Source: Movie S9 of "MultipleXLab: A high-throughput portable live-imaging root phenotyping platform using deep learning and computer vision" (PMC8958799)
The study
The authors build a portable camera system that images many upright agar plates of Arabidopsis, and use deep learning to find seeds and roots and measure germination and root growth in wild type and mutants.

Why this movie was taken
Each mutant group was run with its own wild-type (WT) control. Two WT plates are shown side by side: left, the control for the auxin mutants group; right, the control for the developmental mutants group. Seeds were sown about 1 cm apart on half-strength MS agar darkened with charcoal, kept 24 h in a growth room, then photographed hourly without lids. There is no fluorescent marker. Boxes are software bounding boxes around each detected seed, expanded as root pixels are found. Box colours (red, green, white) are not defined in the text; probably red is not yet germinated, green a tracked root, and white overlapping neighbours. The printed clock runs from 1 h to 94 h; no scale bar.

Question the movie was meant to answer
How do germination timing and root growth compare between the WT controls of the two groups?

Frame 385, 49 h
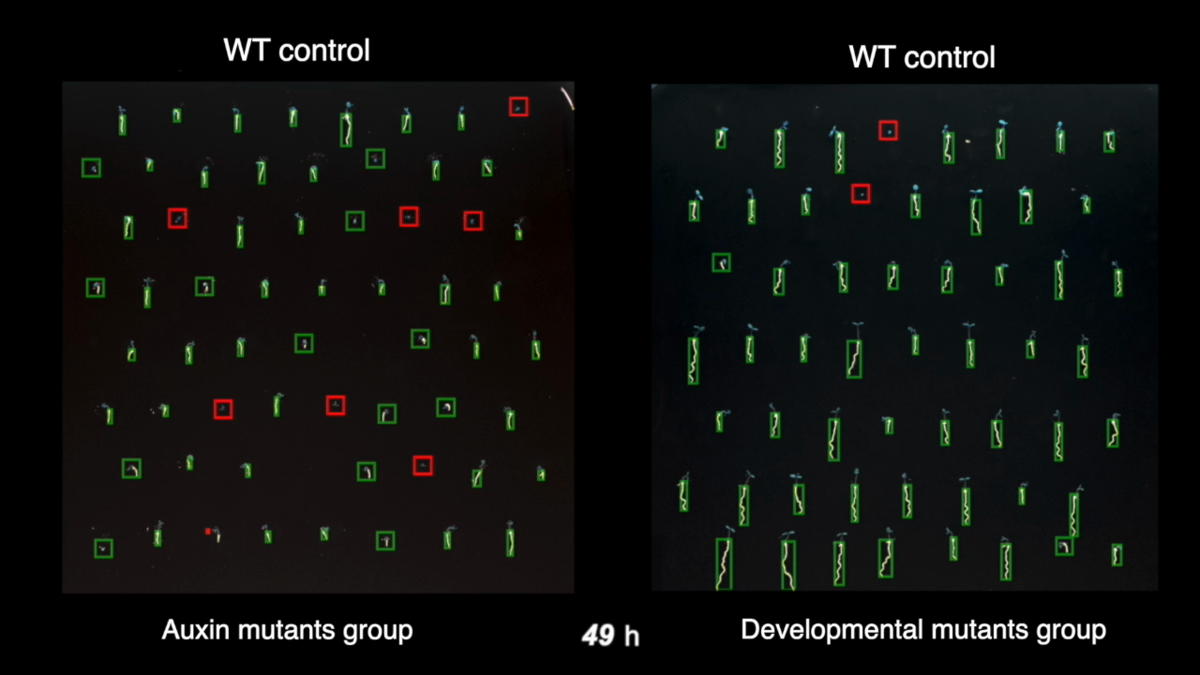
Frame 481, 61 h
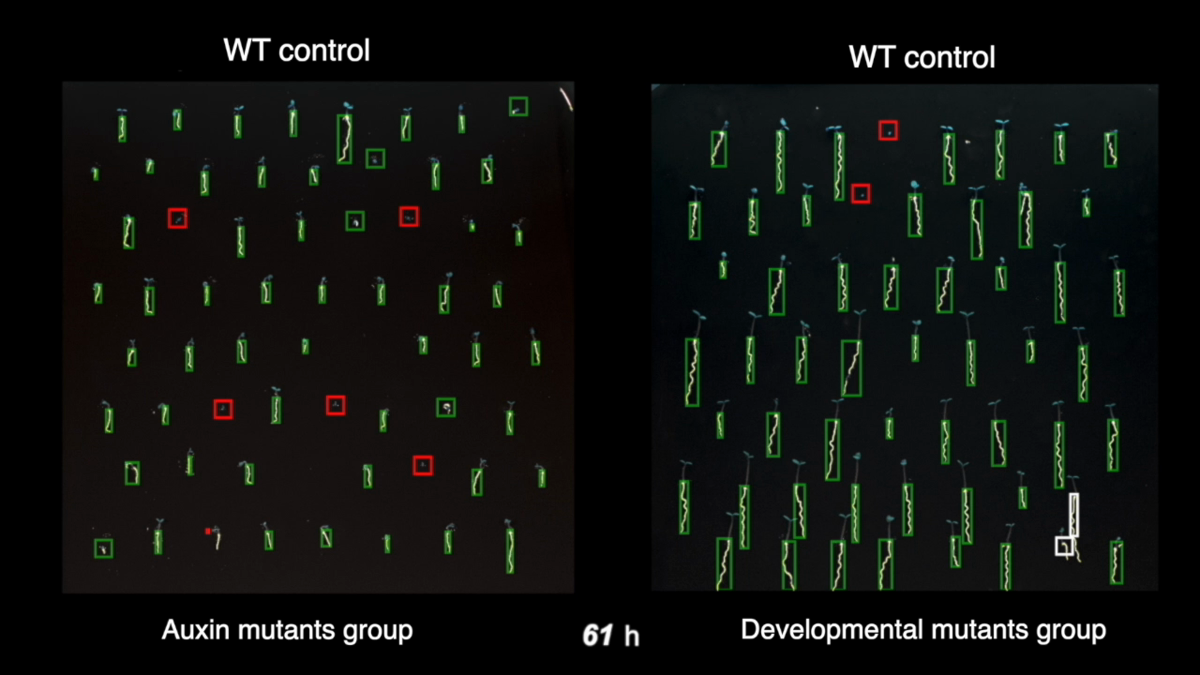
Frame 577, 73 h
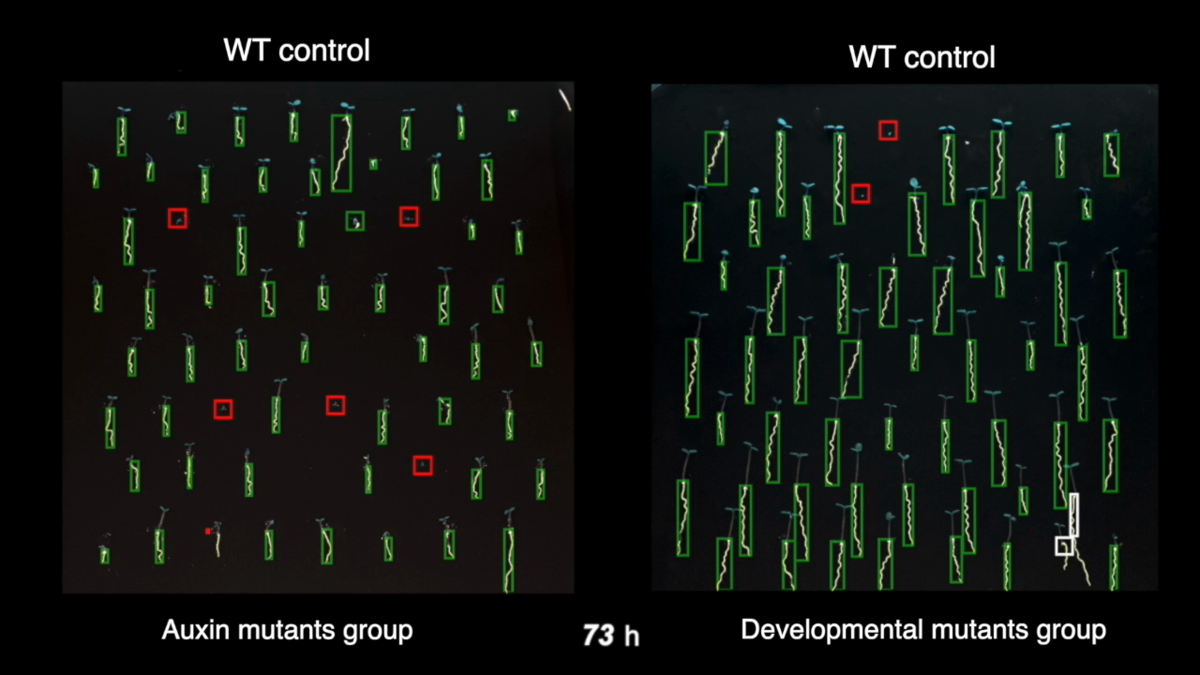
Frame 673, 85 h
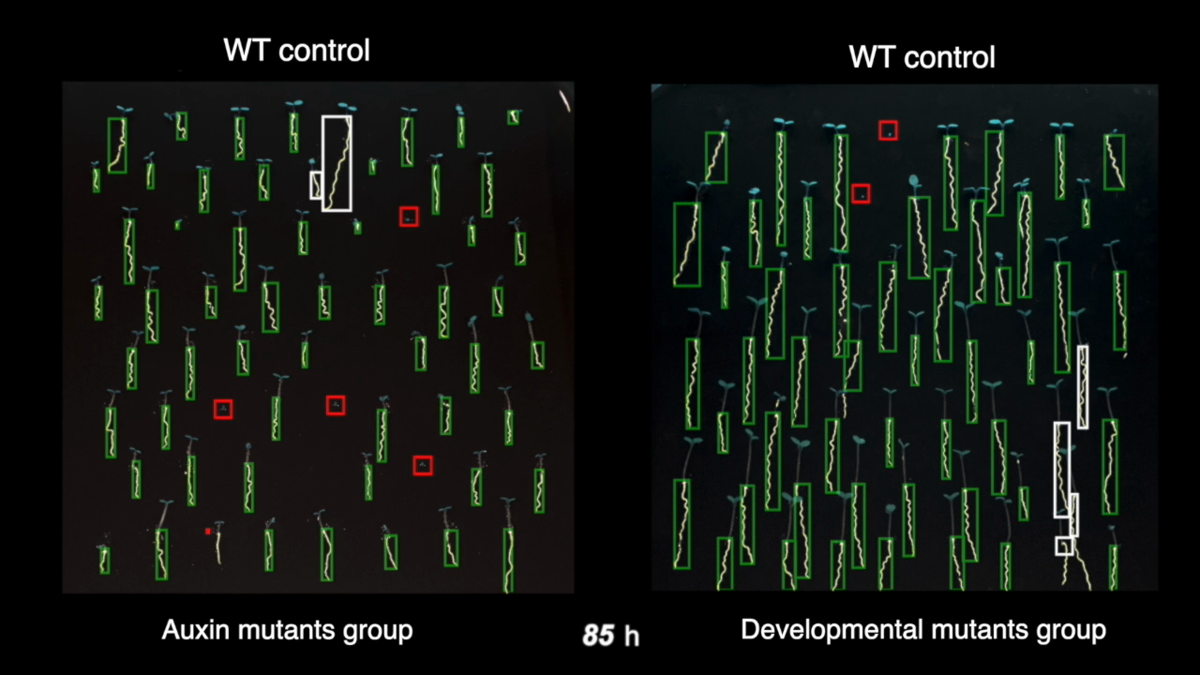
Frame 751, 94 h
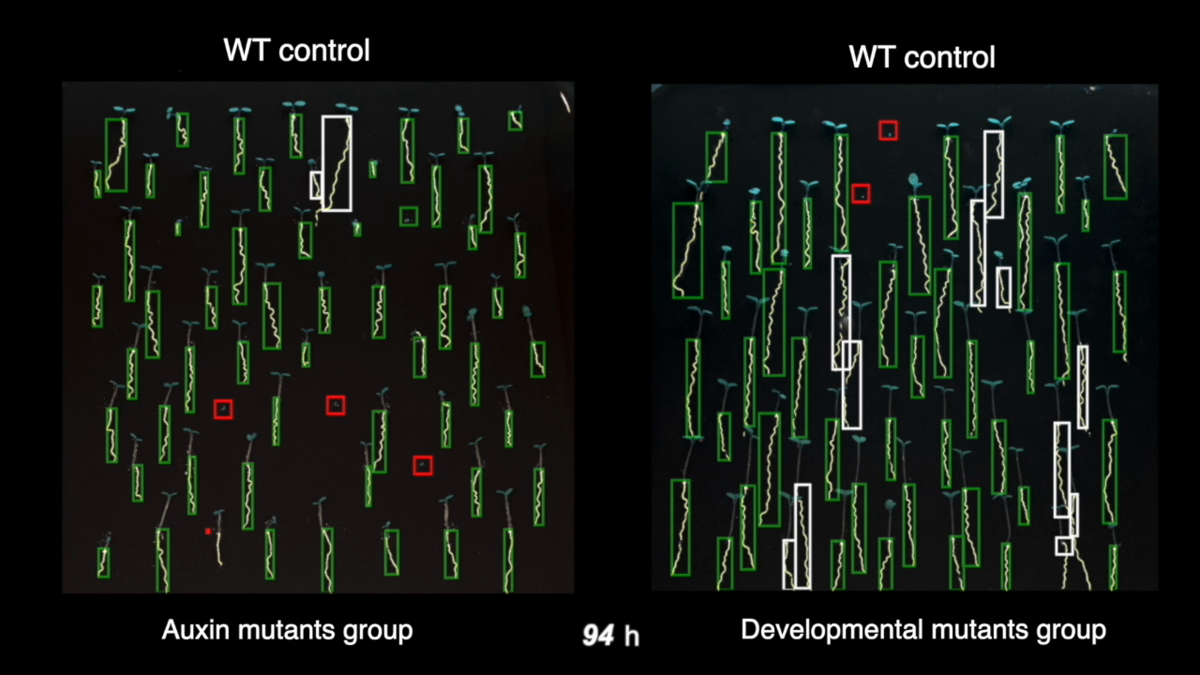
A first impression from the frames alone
A fast slanting root nearly stops at a neighbour's cotyledons, then resumes more vertically along the neighbour's shoot. Seen: this root descends on a steady slant, makes almost no visible progress from about 57-60 h to 73 h, then reappears below the cotyledons by about 76 h and runs straighter downward beside the neighbour's hypocotyl. The tip reappears only a short way below the contact point, less than expected had it kept its former speed while hidden. Roots elsewhere sped up again between 62 and 73 h, so the daily dip alone does not explain the stall. Inference: contact with a living shoot may have slowed the root and reset its direction, through touch response, mechanical blocking or guidance along the hypocotyl. Established: Arabidopsis roots change direction on meeting obstacles.

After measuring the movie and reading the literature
Root slows around passing behind a neighbour's seed-leaf
One thale-cress root slowed to about a quarter of its speed around the time it passed behind a neighbouring seedling's leaf, but part of the apparent stop is the leaf hiding the tip, the slowing began before visible contact, and four roots well away from any shoot more than halved their speed in the same hours.

This is one root on one plate, and contact as the cause could not be tested: there is no inert obstacle, no unannotated image and no second clear crossing.

The event is there. The tip descended at 2.3-2.7 px/h until 57 h, the visible tip crept from y 392 to 396 by 73 h, and at 74 h a bright tip appeared below the cotyledon and moved on at 1.2 px/h. It is the fourth root of the row.

Part of the stop is hiding. From about 65 h the cotyledon and drawn box cover the strip the tip must cross; the rows below are empty until 74 h, when four light up together. Corrected for this, the root averaged about 0.68 px/h over 57-74 h, 0.26 of its former speed. It ranks second slowest of 31.

Is contact needed? Four early, fast roots (53, 41, 66, 55) fell to 0.21-0.48 of their speed over the same hours, at least 15 px from any detected shoot; the same detector does find the target's contact. The target's own slowing began at 57-60 h, with the nearest detected cotyledon still 6-11 px away, although the drawn box blurs the gap. So strong slowing without a shoot occurs here, for reasons I did not test.

What speaks for contact: by 65-73 h the typical root had recovered to 1.56 px/h while the target had not, and it sped up after passing, which the four slow controls did not clearly do.

The straightening is not special: 5 of 30 other roots turned as much or more, their nearest detected shoot 9-23 px away. The root does not hug the hypocotyl and later turns away.

Neither of two other crossings repeats it clearly. Root 13 fell from 2.7 to 1.6 px/h, ratio 0.59, but 6 of 27 controls were as low. Root 11 was visible only as a faint strand for hours, so its rate is unreadable. Movie S8 is apparently the same plate.

I looked at Figs 5-10 and the supplement text. They plot group averages, or single roots from another plate, and mention cotyledon obstruction only as a length error in aux1. Slowing and bending at rigid barriers is established (PMC8651006). All that is left as new is a possible temporary slowing at a living cotyledon. The likeliest account is hiding plus slowing not caused by contact; an added contact effect has about 30%.

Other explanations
1. Contact slowed the root further (touch or drag), about 30%. For: 2nd slowest of 31; speeds up after clearing, unlike the 4 slow controls; still slow at 65-73 h when the plate had recovered. Against: slowing precedes visible contact; root 13's crossing is within the control range; 1 root.
2. Normal growth in a loop hidden by the cotyledon or off the agar, about 5%. For: the hidden strip could hold a small loop; root 11 was only a faint strand for hours. Against: exit nearly in line with entry (x 842 to 844); nothing faint below before 74 h.
3. Guidance down the hypocotyl, under 10% for this root (not exclusive of 1). Against: it runs about 8 px from the hypocotyl and turns away; 5 of 30 controls turned as much. For, elsewhere: root 11 runs beside a hypocotyl, but was already slanting that way.
4. Pure tracking artefact, rejected: the tip at 74 h is far short whatever the box does.

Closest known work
Nearest: PMC8651006 (opened, passages). Arabidopsis roots on vertical gel meeting a plastic barrier bend and form a step, and impeded roots end shorter; growth along the barrier was fairly constant (0.96 mm in 480 min). Same: primary root, object on gel, reduced growth. Differs: rigid planned barrier, many roots, bend within an hour; here a living cotyledon, hourly images, 1 root, no step seen. What is left as new: only a possible temporary slowing at a living cotyledon, unproved.
PMC6972528 (opened, passages): commentary, active auxin-dependent bending within 20 min of barrier contact.
PMC9366319 (opened, passages): commentary, bending and reduced elongation at barriers.
PMC7796506 (opened, passages): AtPiezo in root cap; background.
PMC7522252 (listing only): wheat roots around obstacles.
A search on root contact with a neighbour's shoot returned no match.

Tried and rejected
Green box bottoms as tips: unstable, replaced by arrival time along each root. The 73 h visible tip as the real tip: rejected because of hiding. Root 11's long bright-signal delay as a stall: rejected, a faint strand shows earlier. Movie S8 as a repeat: apparently the same plate. Correction: my first report gave root 13 little loss of speed and about 2.3 px/h; it is 2.7 to 1.6 px/h, within the control range. It also named root 32 among those turning as much; 32 falls just short. Tracks 13, 16, 48, 57, 63 and 11 were broken and left out. The teal detector fails at some hours under box edges, and returned no shoot at all for roots 62 and 58, so those two distances are not evidence.

